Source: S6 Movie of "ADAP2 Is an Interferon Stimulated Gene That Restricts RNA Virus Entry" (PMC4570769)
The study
The authors examine ADAP2, a GTPase-activating protein for Arf6 that binds phosphoinositides, in cultured human cells. They test its effect on infection by several RNA viruses and, because little was known about its localization and trafficking, film tagged ADAP2 together with markers of cell compartments.

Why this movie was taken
It belongs to the set on Rab8a, a GTPase reported earlier at membrane ruffles, macropinosomes and tubular recycling endosomes. Live U2OS cells co-express GFP-Rab8a Q67L, a constitutively active mutant (green), and DsRed-ADAP2 (red); both are overexpressed from transfected plasmids. A companion movie uses wild-type Rab8a. No virus is mentioned for this movie. Three panels show the same field: merge (left; overlap appears yellow to orange), GFP (middle), DsRed (right). Imaging was at 37°C on an incubator microscope, about 48 h after transfection, one image every 10 min. The file repeats frames (about 78 distinct). No clock or scale bar is visible in the frames supplied.

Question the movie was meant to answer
Where are ADAP2 and constitutively active Rab8a in living cells, and how do their distributions compare over time?

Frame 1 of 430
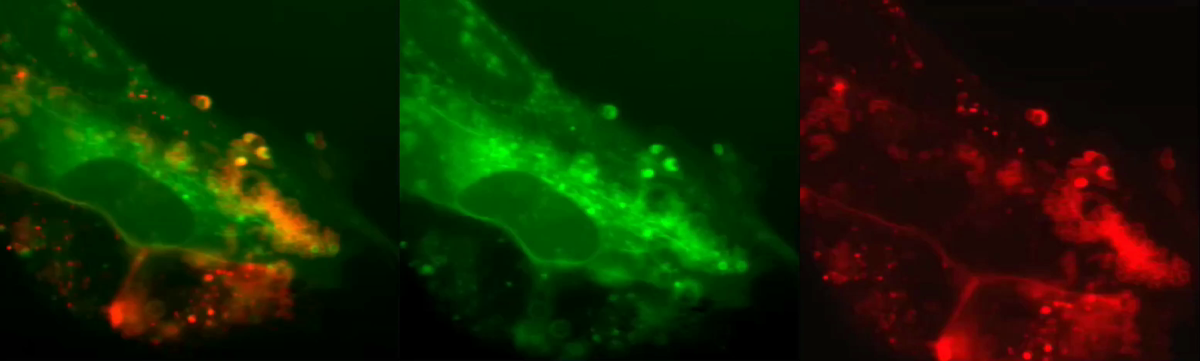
These U2OS cells are sorting two membrane regulators onto partly different membranes. Rab8a is a GTPase that acts on membranes when GTP-bound. The Q67L mutant hydrolyses GTP poorly, so it should stay active there. From earlier work, Rab8a sits on ruffles, macropinosomes and the tubules that recycle membrane to the surface. ADAP2 binds phosphoinositides and promotes GTP hydrolysis by Arf6, which itself drives ruffling and membrane recycling. Ruffles can fold back and seal into macropinosomes, large fluid-filled vesicles that move inward, shrink, fuse or recycle. The movie asks whether the two proteins share this route, and for how long.

At the start, the central cell holds much of its Rab8a Q67L in a dense field of small structures beside the nucleus, probably recycling or Golgi-related membranes, where ADAP2 is scarce. Toward the cell margin the two meet: ADAP2 is concentrated in a broad, dense band that also carries Rab8a. Its scalloped edge and small ring outlines look more like packed vesicles than a folded ruffle, although ruffles could lie among them. Both proteins also mark several larger round vesicles nearby, probably macropinosomes or endosomes. ADAP2 also marks the borders between cells and fills a neighbour that has little Rab8a, so its membrane binding there does not appear to need high levels of the mutant. One frame cannot show where the vesicles came from, and overexpression may enlarge both pools.

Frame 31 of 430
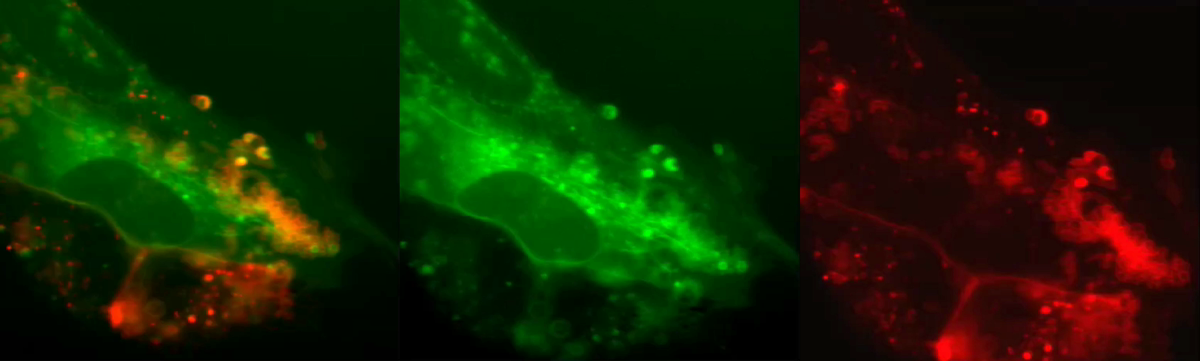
The cells show no detectable change over this stretch: every vesicle, the perinuclear Rab8a Q67L field and the ADAP2-rich borders keep the same position and shape. Living macropinosomes and recycling vesicles would be expected to move or change size within a 10-minute interval, so this is a single exposure held by the file's repeated frames. It therefore says nothing about how stable the shared Rab8a and ADAP2 membranes are.

The held view adds one detail. At the outer tip of the ADAP2 band, Rab8a Q67L also marks small rings. That would fit both proteins sharing an endocytic vesicle population, but whether these vesicles form, fuse or recycle there needs frames in which they move.

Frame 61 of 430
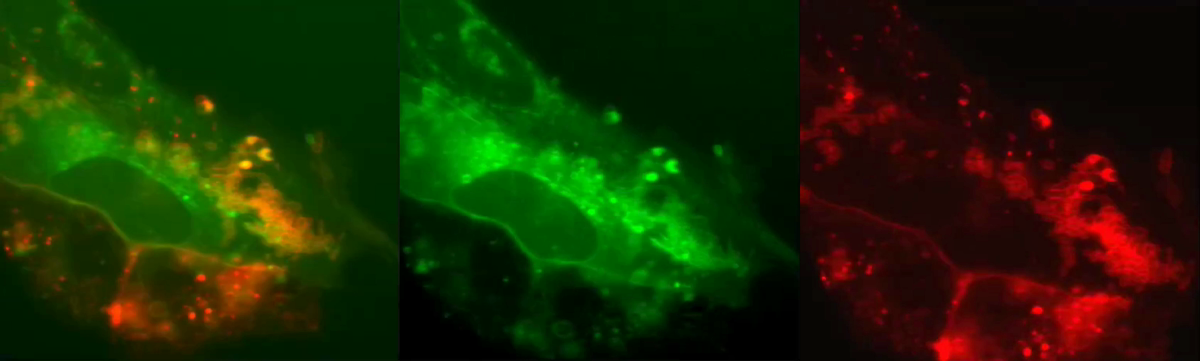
The shared Rab8a Q67L and ADAP2 compartment is now remodelling, but unevenly. At the outer tip of the ADAP2 band, the small rings carrying both proteins are no longer distinguishable, leaving a ragged fringe. Rab8a there appears partly as short, slanted streaks. These could be tubules drawn out of vesicles, as expected if active Rab8a supports recycling, but vesicles moving during exposure, or blending of frames, could give the same shape. The fate of the rings, by fusion, collapse or movement out of focus, cannot be traced.

Just inward, the larger co-labelled vesicles and the dark vacuole they neighbour keep nearly the same arrangement, so this group turns over more slowly. Small ADAP2 dots rearrange across the field, and the neighbour loses a ring at the corner of its ADAP2-rich patch.

The perinuclear Rab8a field remains poor in ADAP2. The change comes in a single step and is then held by repeated frames, so it probably represents one 10-minute interval.

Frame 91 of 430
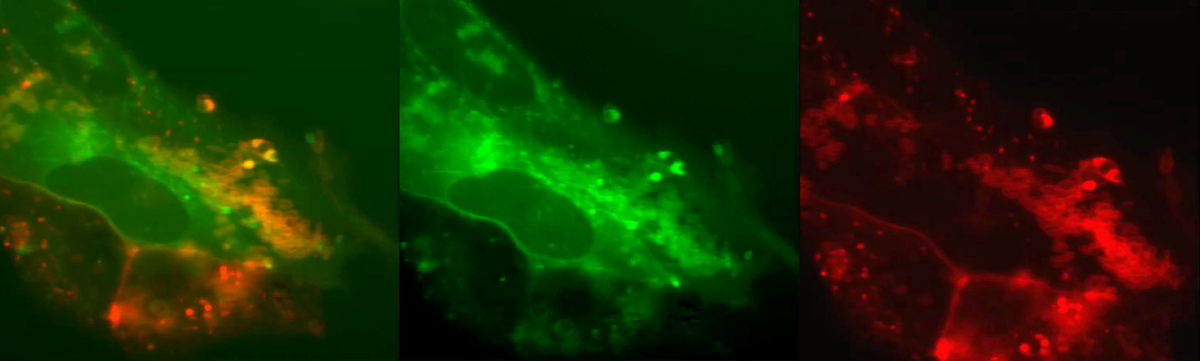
The shared ADAP2 and Rab8a Q67L membranes have reorganised toward the cell centre in another single step. Separate ADAP2 clusters above the nucleus now join the peripheral band in a continuous belt, and overlap with Rab8a extends further inward. Vesicles could be moving along microtubules toward the nucleus or clusters merging, but individual paths cannot be followed. Many flattened oval outlines within the belt strengthen the packed-vesicle reading, although motion may smear their shapes.

Rab8a's perinuclear field has tightened into a bright focus with linear strands beside the nucleus, perhaps recycling tubules. ADAP2 remains scarce in that focus, so even with Rab8a held active the two proteins do not fully share compartments.

The bright co-labelled vesicles persist, but the dark vacuole beside them has lost its round outline, so my earlier view that the whole group turns over slowly holds only for the vesicles. In the neighbour, ADAP2 dots now cluster within its rich patch.

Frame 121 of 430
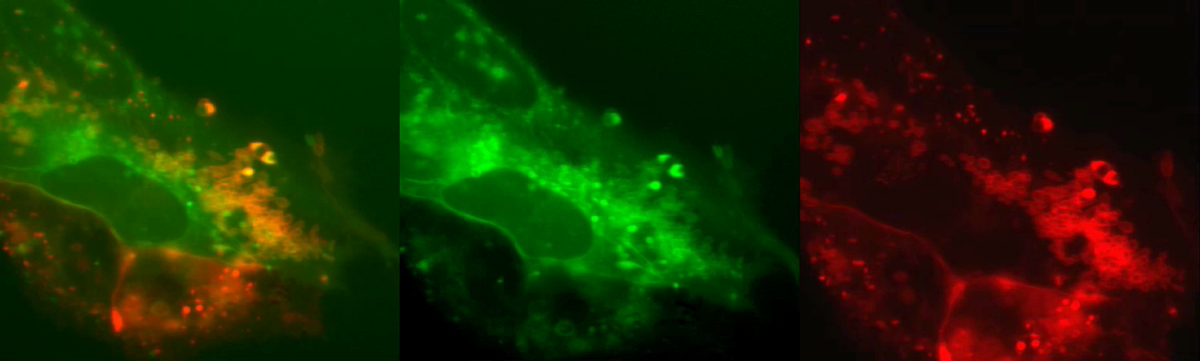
The ADAP2 membranes now resolve as a crowd of separate vesicles. The flattened outlines of the last frame are replaced by many small rounded rings, clearest at the outer tip, where the compact end of the band has loosened and spread. This strengthens the vesicle reading over ruffles, and Rab8a Q67L still overlaps much of the crowd.

Within one step, probably 10 minutes, ADAP2 vesicles have come to surround a dark space on the nuclear side of the band. It could be a large vacuole or simply a gap, since no distinct limiting membrane is visible.

Rab8a's linear strands beside the nucleus have largely given way to scattered dots. Tubules may have broken into vesicles, but my earlier tubule reading is now weaker, because moving vesicles could have been smeared into lines. The perinuclear Rab8a focus stays as bright and compact as before and is still poor in ADAP2, while ADAP2 clusters gather along its far side. The focus therefore outlasts the change in the strands next to it.

The bright co-labelled vesicles persist again, so they outlast the rearrangements around them and may be slow to recycle or mature.

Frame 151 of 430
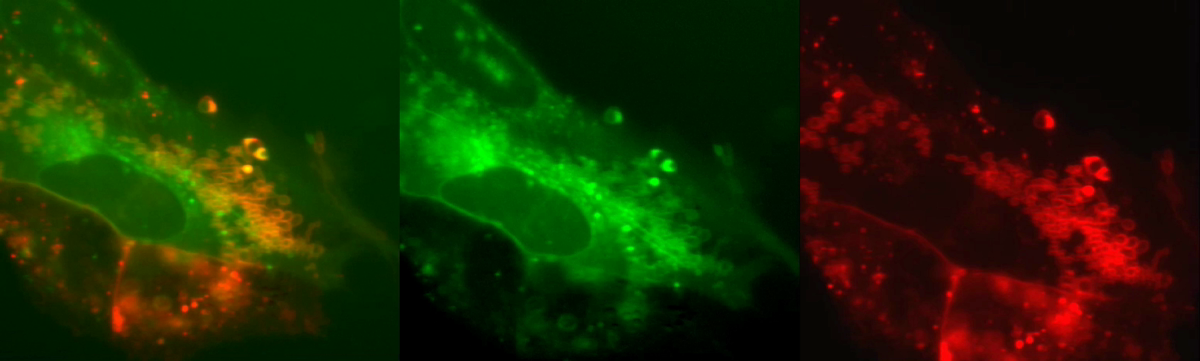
ADAP2 and Rab8a Q67L now appear on the limiting membranes of many of the same vesicles. ADAP2 outlines more separate rings along the outer side of the band, and Rab8a shows similar loops there, so the overlap is more than two neighbouring pools blurring together. These vesicles shift and spread in one step, with little further change. They could be macropinosomes or swollen endosomes, but no budding is visible. On the isolated vesicle at the cell margin, a small ADAP2 ring that adjoined it is no longer separate and a single outline remains. The two may have fused, although overlap in depth could hide the boundary.

The dark space on the nuclear side has become narrower and irregular, with vesicles scalloping its edge. This favours a gap in the crowd over the large vacuole I considered earlier.

Rab8a's perinuclear focus has spread into a slightly broader, hazier patch, either through dispersal or a small focus shift. ADAP2 vesicles flank it but remain scarce inside, so sharing still depends on the compartment. The bright co-labelled vesicles persist.

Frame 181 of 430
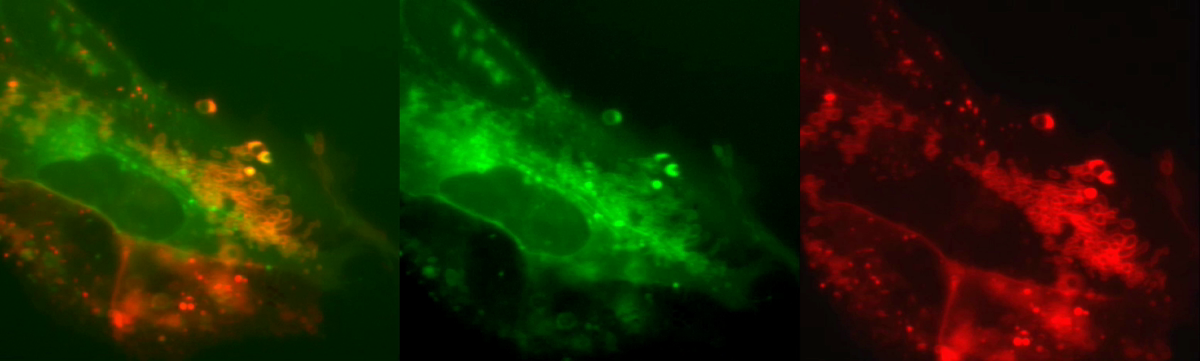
The ADAP2 vesicles pack more tightly without obviously multiplying. In one step, probably 10 minutes, they fill much of the gap on the nuclear side, leaving a small notch, and a large curved outline in the upper part of the crowd gives way to small, pressed-together rings. Crowding or movement toward the nucleus would explain this, and the area the vesicles cover hardly changes. A thick-walled ADAP2 ring stands out near the neighbour's border, perhaps enlarged or just better focused.

The bright co-labelled vesicles persist but are not static: one now has a tapered ADAP2 extension toward the crowd, possibly a tubule or an adjoining vesicle. On the isolated vesicle beyond it, both proteins outline a ring and both are concentrated in a cap on the same side. The cap is therefore a region of shared membrane or a closely attached vesicle, and ADAP2 and Rab8a Q67L are enriched there together.

Rab8a forms beaded rows beside the nucleus, compatible with vesicles along tracks or fragmented tubules. Its perinuclear patch remains poor in ADAP2.

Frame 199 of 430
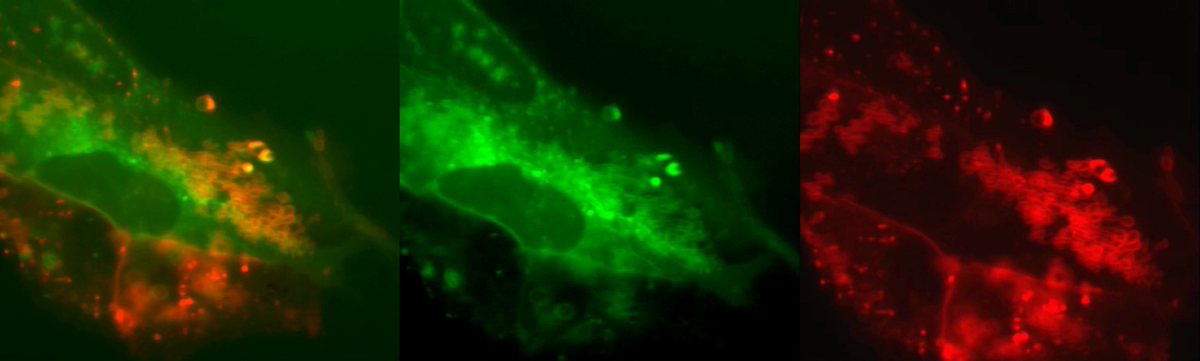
The ADAP2 vesicle crowd is being drawn out rather than replaced. Many small rings have become narrow outlines lying roughly parallel along the band, which now reaches further over the nucleus. At the outer edge, one rounded ADAP2 vesicle trails a thin strand into the crowd, and others are elongated loops. Traction by motors along microtubules, or tubules pulled from vesicles, could produce this. The bright vesicles stay sharp, so drift of the whole field is unlikely, though movement of individual vesicles during exposure could still flatten them.

Rab8a Q67L shows a similar meshwork of small loops in the outer crowd, so the two proteins remain on overlapping membranes as these deform. Its beaded rows beside the nucleus are less distinct, and ADAP2 is still scarce in the perinuclear patch.

The tapered ADAP2 extension and the thick-walled ring near the neighbour both persist, making a momentary focus effect less likely. The notch has reshaped but not closed, while the neighbour's ADAP2 dots have rearranged.

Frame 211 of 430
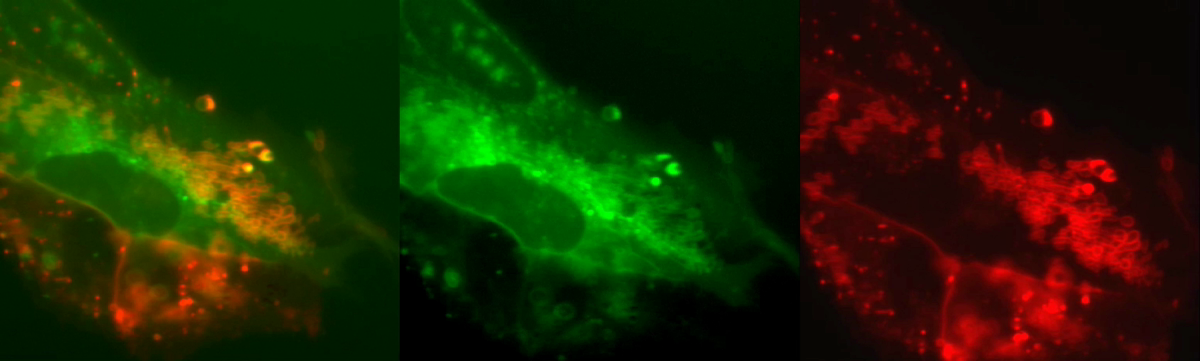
The cells show no detectable change over this stretch. The drawn-out ADAP2 loops, the bright co-labelled vesicles, the Rab8a Q67L perinuclear patch and the neighbour's ADAP2 dots all keep the same place and shape. Vesicles this crowded and deformed rearranged at each earlier step, so this is probably one exposure held by repeated frames. It cannot tell us whether the elongated membranes are stable, relaxing or breaking into tubules.

The held view does show one more place where the proteins differ. Beyond the bright vesicles, at the end of a faint process at the cell margin, ADAP2 outlines a small ring while Rab8a is strongest in a patch beside it. The two could occupy adjoining membranes or different domains of one ruffle or vesicle. If the tip moved between the two channel exposures, however, the same membrane could appear displaced, so this separation is only tentative.

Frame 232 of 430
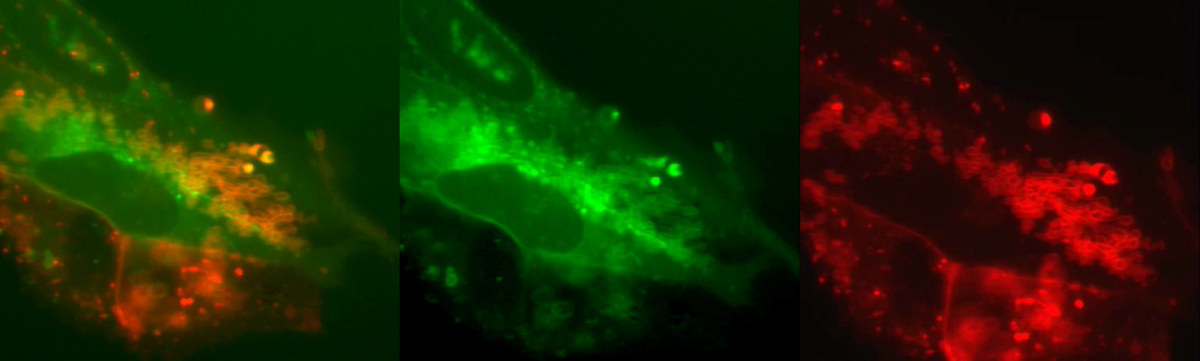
The vesicle crowd shared by ADAP2 and Rab8a Q67L is being redistributed along the cell, away from the outer tip. Its end nearest the nucleus has loosened into small clusters and separate ADAP2 rings, while the middle has packed up against the bright co-labelled vesicles. Transport along microtubules would explain this without new vesicles forming, though individual paths cannot be traced. Many outlines remain flattened and roughly parallel in their new positions, which suggests sustained traction or crowding, though motion during exposure could repeat the effect.

The crowd now reaches a bright Rab8a pool beside the nucleus, and ADAP2 covers most of that pool, so sharing has spread inward. The main perinuclear focus is still poor in ADAP2.

On the isolated vesicle, Rab8a's cap has condensed to a bright spot with roughly half its former area. ADAP2 is concentrated at the same place, and a dim rounded outline remains beside the spot. The vesicle may be gathering both proteins into one domain or shrinking on one side, or it may have tilted out of focus.

Rab8a also forms a brighter, beaded strand along the crowd's nuclear side, perhaps tubules or aligned vesicles. Near the neighbour's border, the thick-walled ADAP2 ring has become an elongated blur, so it was not as stable as it seemed.

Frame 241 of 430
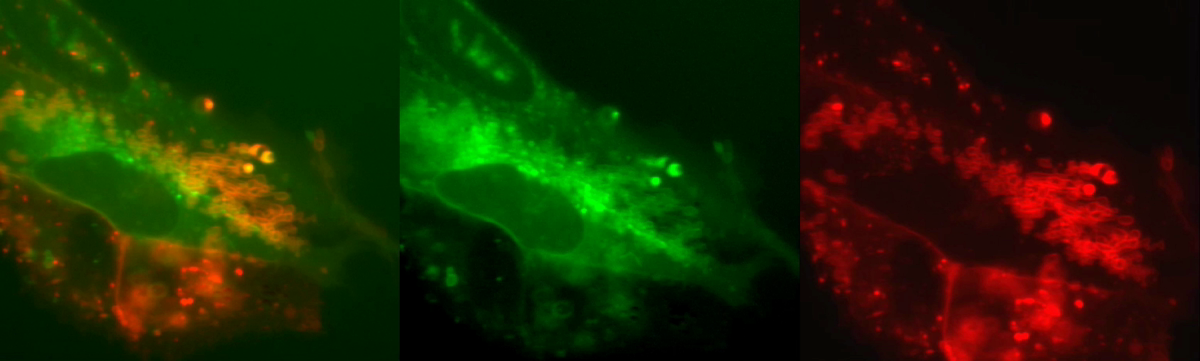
The cells show no detectable change over this stretch. The flattened ADAP2 loops, the bright co-labelled vesicles, the Rab8a Q67L strand and the neighbour's ADAP2 dots all stay in place. Because this crowd rearranged at every earlier step, this is most likely one exposure held by repeated frames, so it cannot show whether the loops relax or break up.

The held view does strengthen one tentative point. At the end of the faint process at the cell margin, ADAP2 still outlines a small ring with the Rab8a patch beside it, as in the earlier exposure. Movement between channel exposures is less likely to give the same offset twice, and the small round vesicle near the crowd carries both proteins in register, which argues against misaligned channels. The two proteins therefore probably occupy adjoining membranes or separate domains there, even though they overlap on the nearby vesicles.

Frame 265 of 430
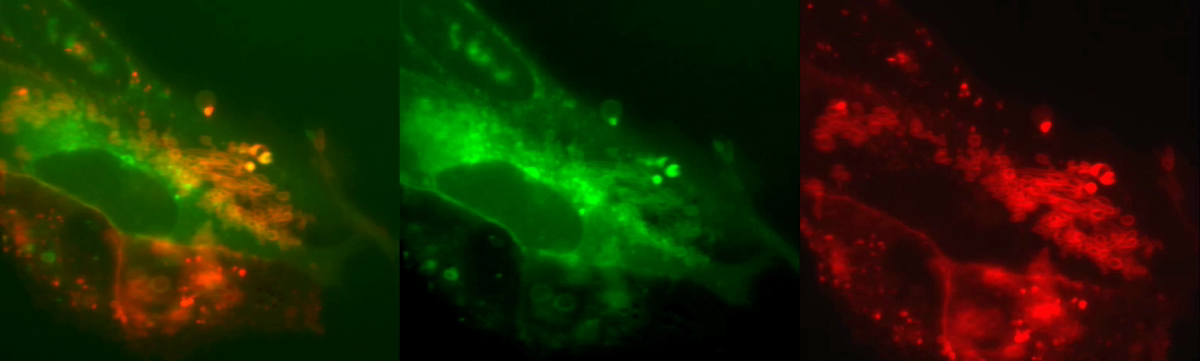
The shared vesicle crowd is being stretched more strongly, and unevenly. Beside the bright co-labelled vesicles, ADAP2 loops have become long, thin, nearly parallel strands running inward, while vesicles toward the outer tip remain rounded or oval. Motors pulling along microtubules could draw out membranes locally, although fast vesicle movement during exposure could mimic strands. A cleft now opens on the crowd's nuclear side, and separate ADAP2 rings stand out where the crowd thins over the nucleus, so vesicles are still redistributing rather than clearly multiplying. Within the outer part of the crowd, Rab8a Q67L has thinned around a dark space lined by ADAP2 loops. It could be a gap opening as vesicles move away, or a vacuole.

On the isolated vesicle, the shared bright spot is now at one pole of a larger, dim round body. Rab8a outlines this body, and ADAP2 fills it faintly. It could be a swollen vesicle that keeps a lasting domain enriched in both proteins. It bulges beyond the cell margin, however, so a small surface bleb next to a compact vesicle is also possible.

Rab8a's strand along the crowd is less continuous, and its perinuclear focus remains poor in ADAP2. In the neighbour, a row of ADAP2 dots has dispersed.

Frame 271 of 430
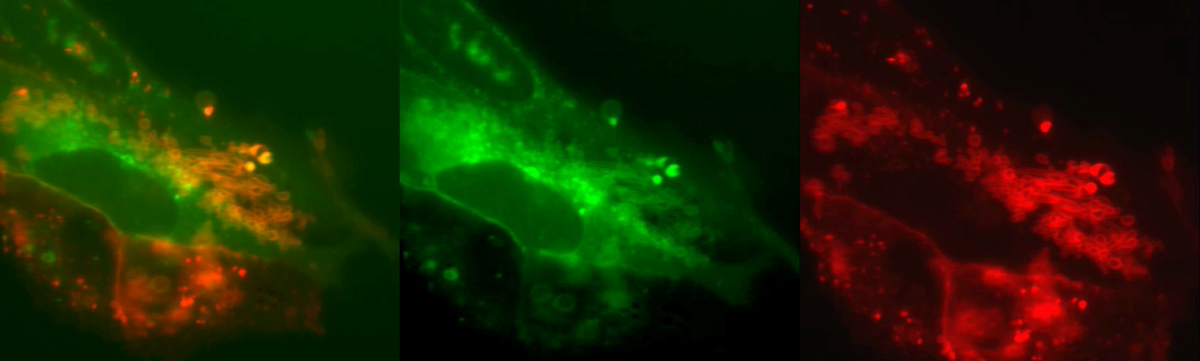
The cells show no detectable change over this stretch: the parallel ADAP2 strands, the rounded loops at the outer tip, the isolated vesicle with its bright pole and the Rab8a Q67L perinuclear patch all keep their place and shape. This is most likely one exposure held by repeated frames, so it cannot show whether the strands are true tubules or vesicles smeared by movement.

The held view does show that the bright co-labelled vesicles are not all alike. The larger, curved one is relatively richer in ADAP2, whereas its neighbour and the small round vesicle carry proportionally more Rab8a. Vesicles sharing both proteins may therefore differ in maturity or in phosphoinositide content, which could set how much ADAP2 they bind, but neither is measured here. At the margin process, Rab8a still lies beside the ADAP2 ring, as in earlier exposures, which again favours adjoining membranes or separate domains.

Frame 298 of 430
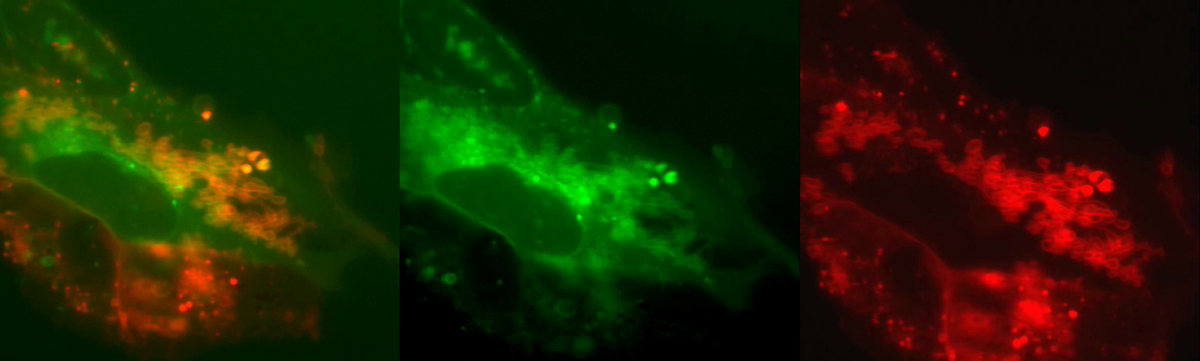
The stretched part of the ADAP2 vesicle crowd is partly relaxing. Beside the bright co-labelled vesicles, many of the long parallel strands have given way to shorter flattened loops and small packed rings, though a few thin strands remain. Easing of motor traction would allow this, as would tubules breaking into vesicles, but so would less smearing by movement. The crowd has also filled in on its nuclear side, where the cleft is now a small notch, again suggesting redistribution rather than growth. In its outer part, the space depleted of Rab8a has widened.

Rab8a Q67L now shows a lobed outline above the nucleus that follows the ADAP2 crowd, so overlap extends inward with these vesicles, while its perinuclear focus stays poor in ADAP2. The isolated vesicle keeps its shared bright pole. The dim round body beside it is slightly larger and fainter, so the compact spot is the more lasting structure.

In the neighbour, ADAP2's pointed extension has become blunt and its dots have rearranged. The change comes in a single step, probably one 10-minute interval.

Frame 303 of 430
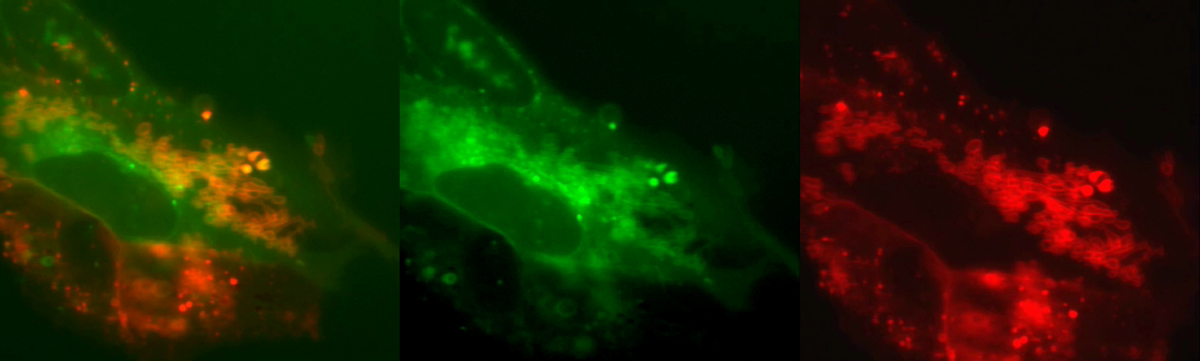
The cells show no detectable change over this short stretch. The shortened ADAP2 loops, the bright co-labelled vesicles, the isolated vesicle with its shared pole and the beaded Rab8a Q67L field beside the nucleus all keep their place and shape. This is most likely one exposure held by repeated frames, so it cannot show whether the stretched membranes are still relaxing or have settled.

The held view does bring out a point in the neighbour below the central cell. Although its overall Rab8a level is low, Rab8a marks a few round vesicles there that look relatively poor in ADAP2, while many nearby ADAP2 dots carry little Rab8a. The partial separation seen in the central cell may therefore also occur at lower Rab8a expression, perhaps because ADAP2 needs particular phosphoinositides on the membrane. The vesicles are faint, however, and no lipid is measured, so this is tentative.

